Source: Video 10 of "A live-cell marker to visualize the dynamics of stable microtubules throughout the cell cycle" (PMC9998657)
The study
The authors build StableMARK, a fluorescent marker meant to show stable (long-lived) microtubules in living cells, test how it behaves in cultured cells, and use it to follow these microtubules over the cell cycle. It is a truncated human Kinesin-1 (residues 1–560) with the G234A rigor mutation, which makes it let go of microtubules very slowly, fused to two copies of mNeonGreen.

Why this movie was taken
It belongs to the part on cell division. Human U2OS Flp-In cells carry StableMARK stably and were given doxycycline to switch on low expression. Cells were picked in metaphase and followed in 3D by spinning-disk confocal microscopy. Only StableMARK was imaged, in one panel with inverted contrast (darker means more signal); DNA and total tubulin are not shown. Each frame should be a maximum projection of 25 slices 0.75 µm apart, as in the matching figure. Frames are 2.5 min apart, for 1 h 55 min; the printed clock is h:min:s. No scale bar is visible in the frames seen.

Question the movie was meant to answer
Where is the StableMARK signal as a cell divides, and how does its distribution change over time?

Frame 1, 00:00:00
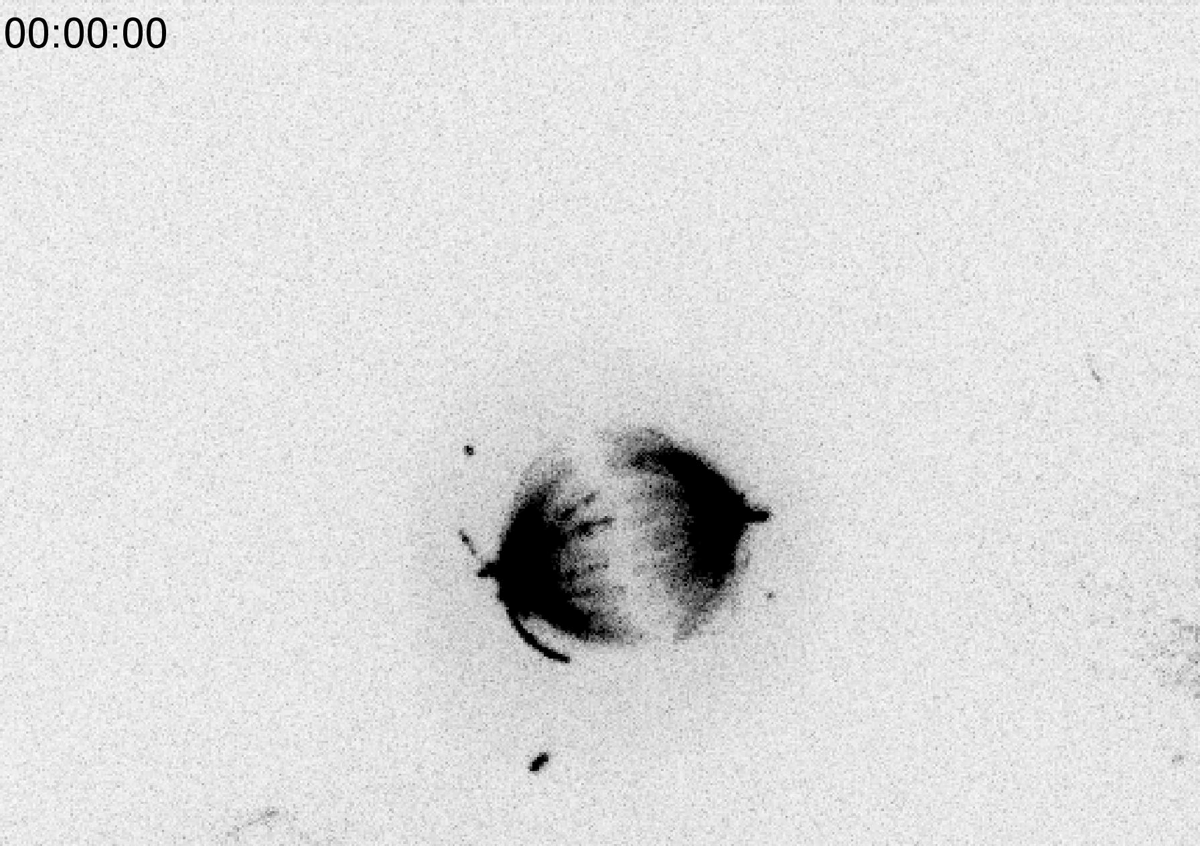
This human U2OS cell is in mitosis, with its microtubules built into a bipolar spindle. In such spindles, kinetochore fibres (bundles anchored at chromosomes) persist for minutes, while astral and many non-kinetochore microtubules turn over in seconds to tens of seconds. StableMARK, a rigor kinesin that lets go very slowly, should report the longer-lived set. The experiment asks where that set lies as the chromosomes separate and the cell divides; low expression matters because rigor kinesin can itself stabilise microtubules.

The cell now appears to be in metaphase: two StableMARK-rich half-spindles face each other across a pale equatorial band, where the unlabelled chromosomes probably sit aligned. Marker is densest toward the poles, where fibres converge, and finger-like bundles reach from one half toward the equator, as expected of kinetochore fibres. Almost no astral array is marked, which fits its fast turnover, though total tubulin is not shown.

A short stub projects outward from each pole, perhaps stable microtubules associated with the centrosome. A thick curved bundle beside one half-spindle and a few short pieces in the surrounding cytoplasm may be interphase microtubules that survived mitotic entry, but marker aggregates could explain the compact ones.

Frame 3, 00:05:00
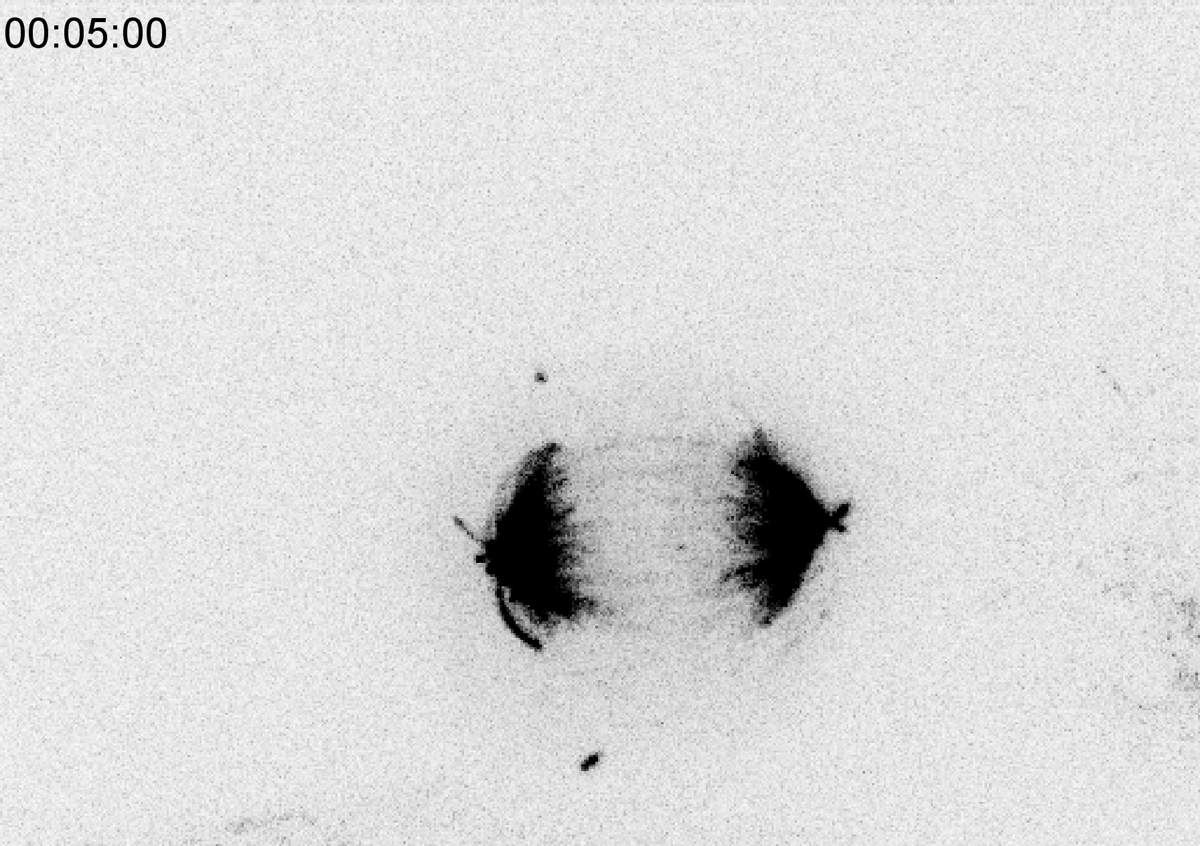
The cell has entered anaphase: the sister chromosomes, though unlabelled, are probably being drawn apart at the equator-facing ends of the marked fibres. Up to 2.5 min the pale equatorial gap widens only slightly, then by 5 min it roughly doubles. Most of this opening accompanies the poles, which move about a quarter to a third farther apart, mostly in the second step, so spindle elongation (anaphase B) contributes more than fibre shortening in this projection. In human cells, sliding of overlapping midzone microtubules is thought to be the main drive, with cortical pulling possibly helping in late anaphase (PMC8098747). The half-spindle beside the curved bundle also becomes shallower, by roughly an eighth, as expected when kinetochore fibres shorten during poleward movement (anaphase A); the other changes much less, although tilt could hide some shortening.

The shortening fibres keep dense StableMARK, so this set remains marked as it disassembles. Faint strands now span the gap, probably interpolar microtubules of the early midzone, still far less marked than the kinetochore fibres.

The stub at one pole now looks forked, perhaps two centrioles with their stable microtubules. The curved bundle stays beside its half-spindle, which supports a long-lived microtubule bundle.

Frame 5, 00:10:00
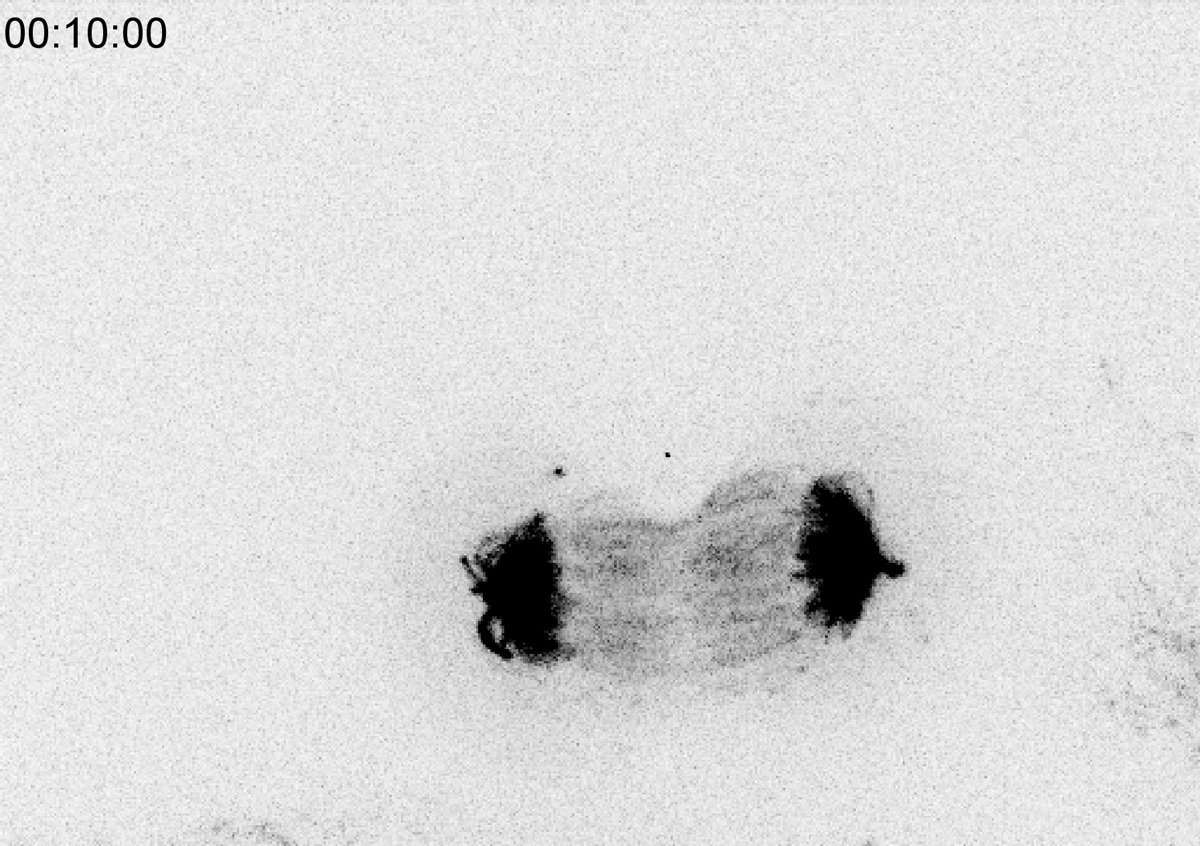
The cell is in late anaphase and has begun cytokinesis. Anaphase B continues at a fairly steady pace: the poles move about 15% farther apart over 5 min, and the space between the half-spindles widens by about half. The half-spindles become slightly shallower, so kinetochore-fibre shortening adds less than before.

By 10 min the outline of marked midzone strands is notched at the equator on one side only, where a furrow is probably ingressing. In animal cells, RhoA-driven actomyosin contracts here, positioned partly by midzone signals.

StableMARK also builds up along midzone microtubules on both sides of a paler equatorial strip, consistent with bundling and stabilisation. The strip probably marks the antiparallel overlap, where crosslinkers such as PRC1 may limit marker binding.

The curved polar bundle persists but bends more tightly, as a long-lived polymer might if pressed by the cortex. The detached rod below the spindle vanished by 7.5 min, so it may have been floating debris rather than a surviving microtubule.

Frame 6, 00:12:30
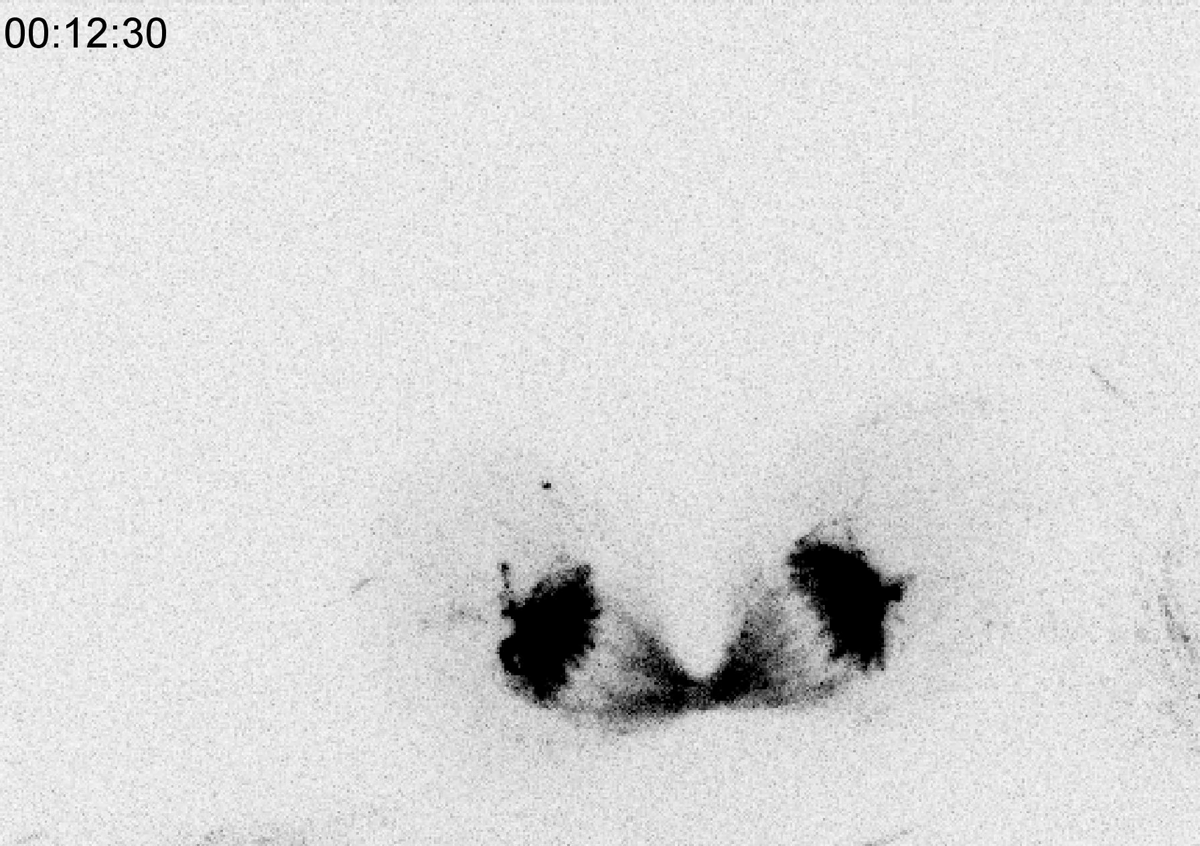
The cleavage furrow has cut deeply into the cell in 2.5 min, almost entirely from the side already notched, which confirms one-sided cytokinesis. The midzone is squeezed to roughly a fifth of its former width and lies against the opposite side of the cell. An actomyosin ring closing unevenly probably does this; asymmetric furrowing is known in other animal cells, often linked to uneven adhesion or cortical contractility.

StableMARK now marks the midzone much more densely, in two wedges that meet at the waist. Crowding of the same microtubules explains part of this, but further stabilisation and marker binding may add to it. The pale equatorial strip is barely resolved. Paler zones between wedges and half-spindles probably hold the chromosomes.

Spindle elongation has stopped: the poles sit slightly closer together in projection, and the half-spindles tilt as the daughters fold around the furrow. They remain densely marked, so kinetochore-fibre remnants persist. Faint filaments near the poles may be early new cytoplasmic microtubules.

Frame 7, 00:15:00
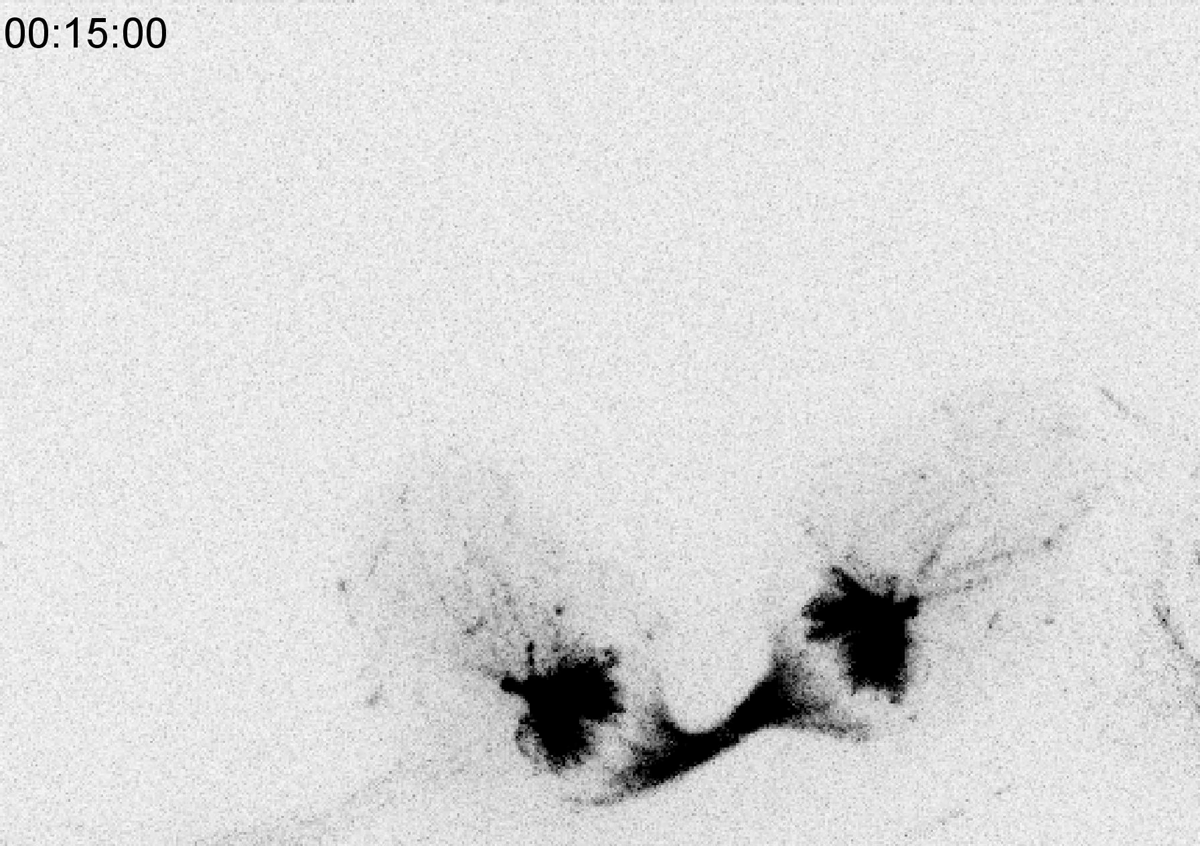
The midzone is now being compacted into an intercellular bridge. The waist is hardly narrower than before, but the tightly packed part has grown from a short pinch into a long, dense bundle that fans out into each daughter. Its outline now curves inward on the opposite side too, toward one daughter, so the furrow is no longer purely one-sided. The actomyosin ring probably gathers the microtubules while bundling proteins hold them together. StableMARK rises strongly here, suggesting stabilisation as well as crowding. No pale equatorial strip is visible, though such dense signal could hide it.

StableMARK-labelled filaments now radiate from both poles into the daughter cytoplasm, strengthening the earlier hint of a new array. Falling Cdk1 activity is known to favour longer, less dynamic microtubules at mitotic exit; marker released from spindle fibres may add to the labelling. The half-spindles become lobed yet stay dense, probably as kinetochore-fibre remnants loosen. Pole separation barely changes, so elongation has not clearly resumed.

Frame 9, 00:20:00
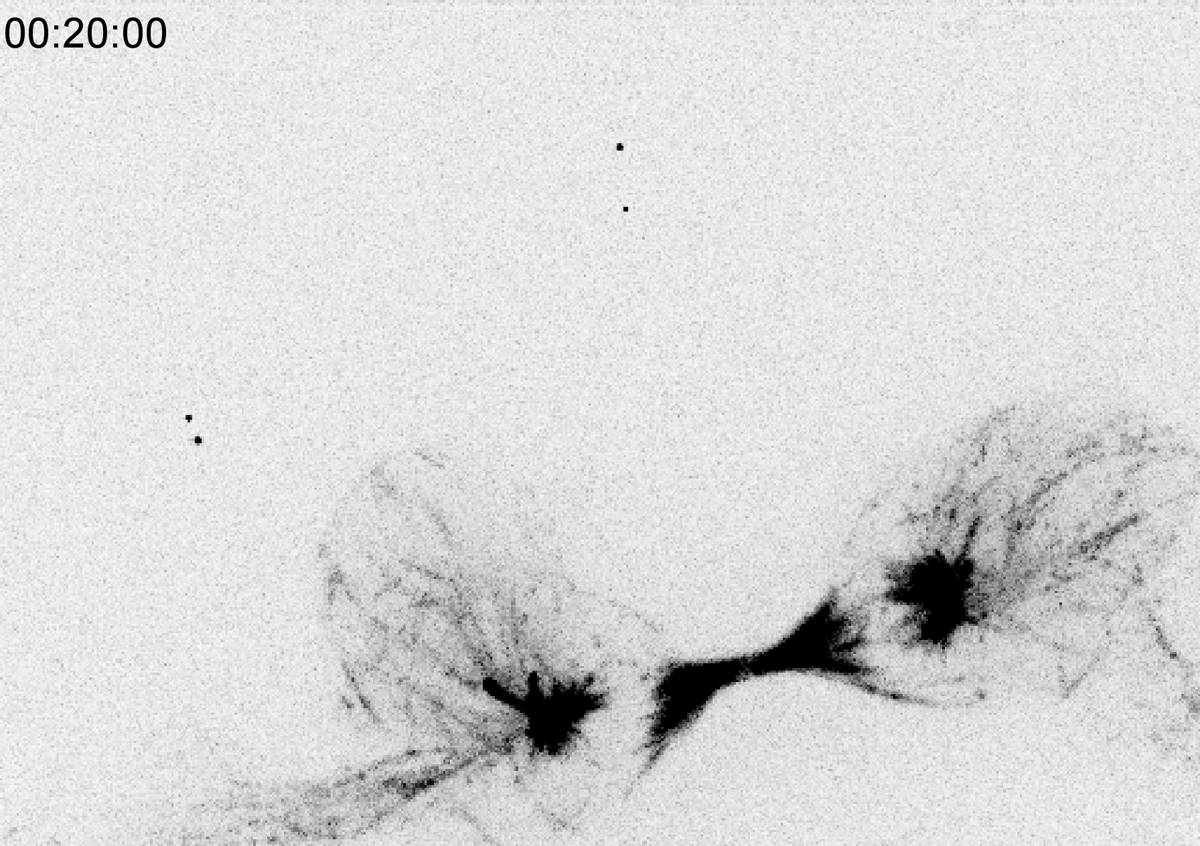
The daughters are moving apart while the furrow closes from both sides around the intercellular bridge. The waist of its marked bundle narrows by only about a fifth, and it shifts back almost onto the line between the poles, so the lagging side has caught up. A minute paler point at the waist may be the antiparallel overlap of a forming midbody, but it is barely resolved.

Pole masses separate by about a third between their centres, steadily over 5 min, after the earlier pause; part of this reflects the masses shrinking. Renewed spindle elongation could contribute, but the daughters are probably mostly pulling apart as they respread: StableMARK-labelled filaments fill more of their cytoplasm, curve along the cell margins and run into a long extension behind one daughter.

The half-spindle remnants shrink into spiky clusters while the bridge stays densely marked. Kinetochore fibres are probably disassembling, with some released marker rebinding to the new array; the midzone set is better protected. The polar stub of one daughter now stands out as a thick rod, probably uncovered or reoriented rather than newly grown.

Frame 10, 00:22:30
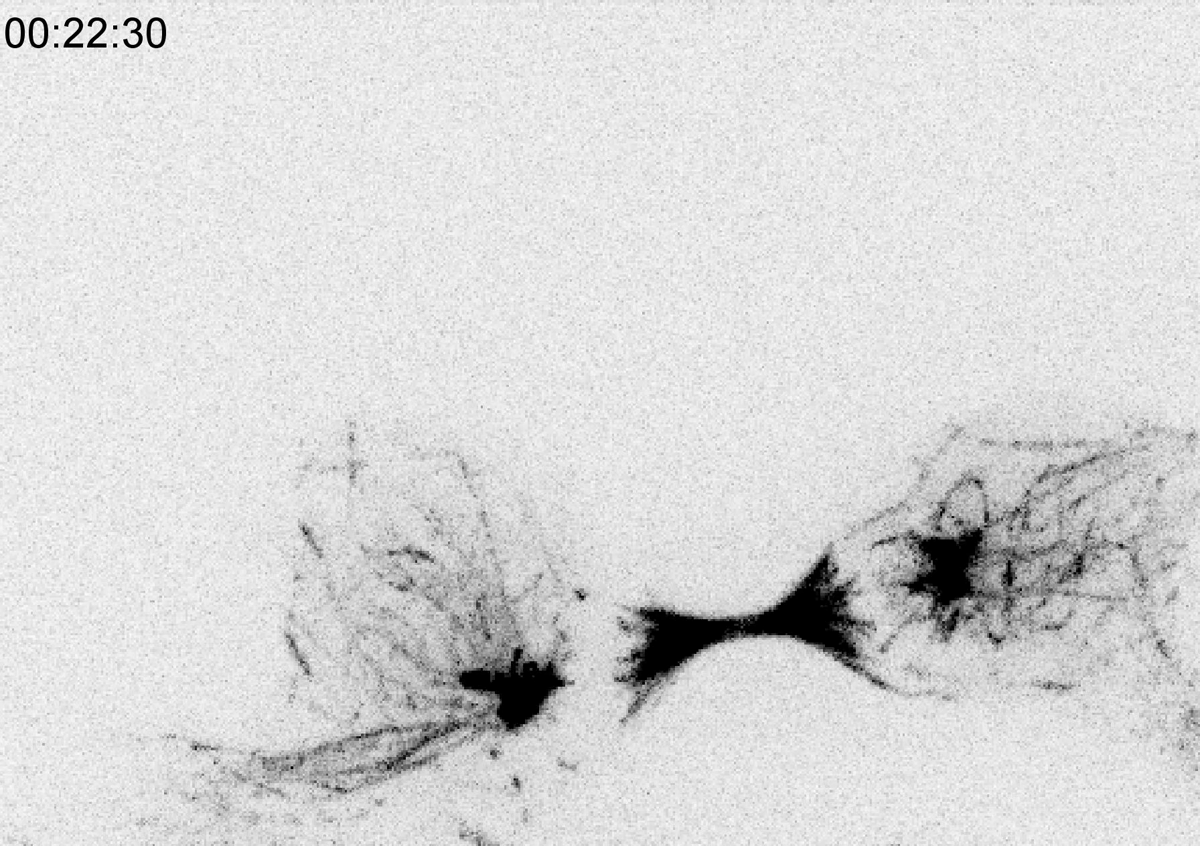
The daughters keep pulling apart, faster than the intercellular bridge lengthens. The pole masses separate by about another tenth in 2.5 min, while the marked bridge grows only a few percent and its waist stays about as wide, so most of the new distance opens between the bridge ends and the poles. This fits the daughters' bodies moving as they respread, more than midzone sliding, in this interval; constriction may be pausing or limited by the packed microtubules. A slightly paler point persists at the waist, modestly strengthening the case for a midbody overlap, where dense crosslinkers may limit StableMARK binding.

Both flared ends of the bridge fray into separate bundles, still set apart from the pole masses by pale zones that probably hold the re-forming nuclei.

The daughters remodel their spindle remnants unevenly: one pole mass shrinks among bent and looped filaments, while the other stays compact with its thick rod and a thinner one beside it. StableMARK-labelled filaments look more distinct and often curved, resembling the stable microtubules known from interphase cells. Released marker is probably joining this set, though new stabilisation could contribute.

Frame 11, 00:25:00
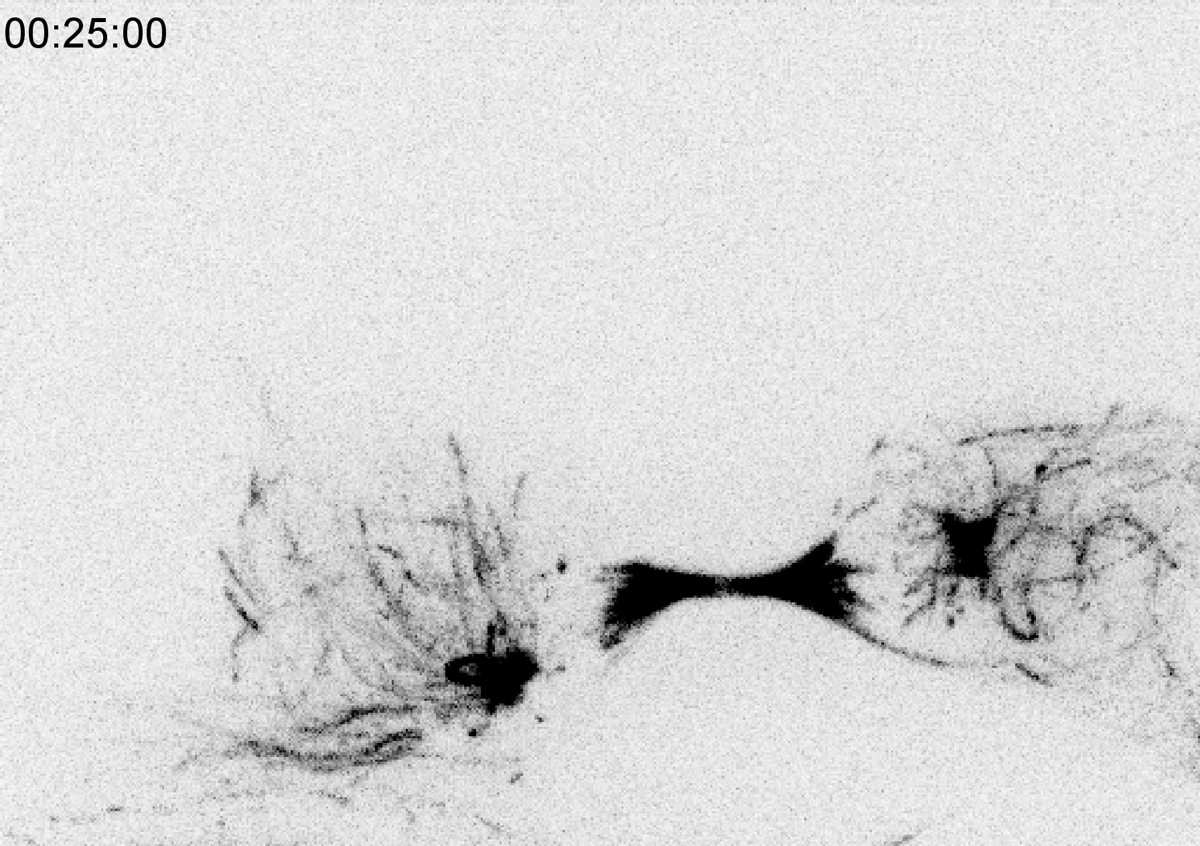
The daughters keep spreading apart, and the intercellular bridge is now drawn out with them. The pole masses separate by about another tenth, the marked bridge lengthens by roughly 5–10%, and its waist thins by about a tenth. Tension from the respreading daughters probably stretches the bundle, as known for bridges of other human cells (PMC9730121); microtubule sliding or growth within it would let it lengthen. Both flared ends narrow, probably because bundling and the closing cortex gather the frayed microtubules inward. The pale point at the waist is now clearer, strengthening the midbody-overlap reading.

One daughter's outermost filaments move farther from the bridge, and its StableMARK-labelled array sharpens into long filaments fanning from the pole. The other daughter's pole mass shrinks again among hooked, curving filaments, consistent with spindle remnants giving way to an interphase-like array. One long filament still links its bridge end to the cell margin.

The thick rod at the compact pole now looks like a closed loop, so it is more likely a curled stable bundle than a centriole; a thinner straight rod stands separately beside it.

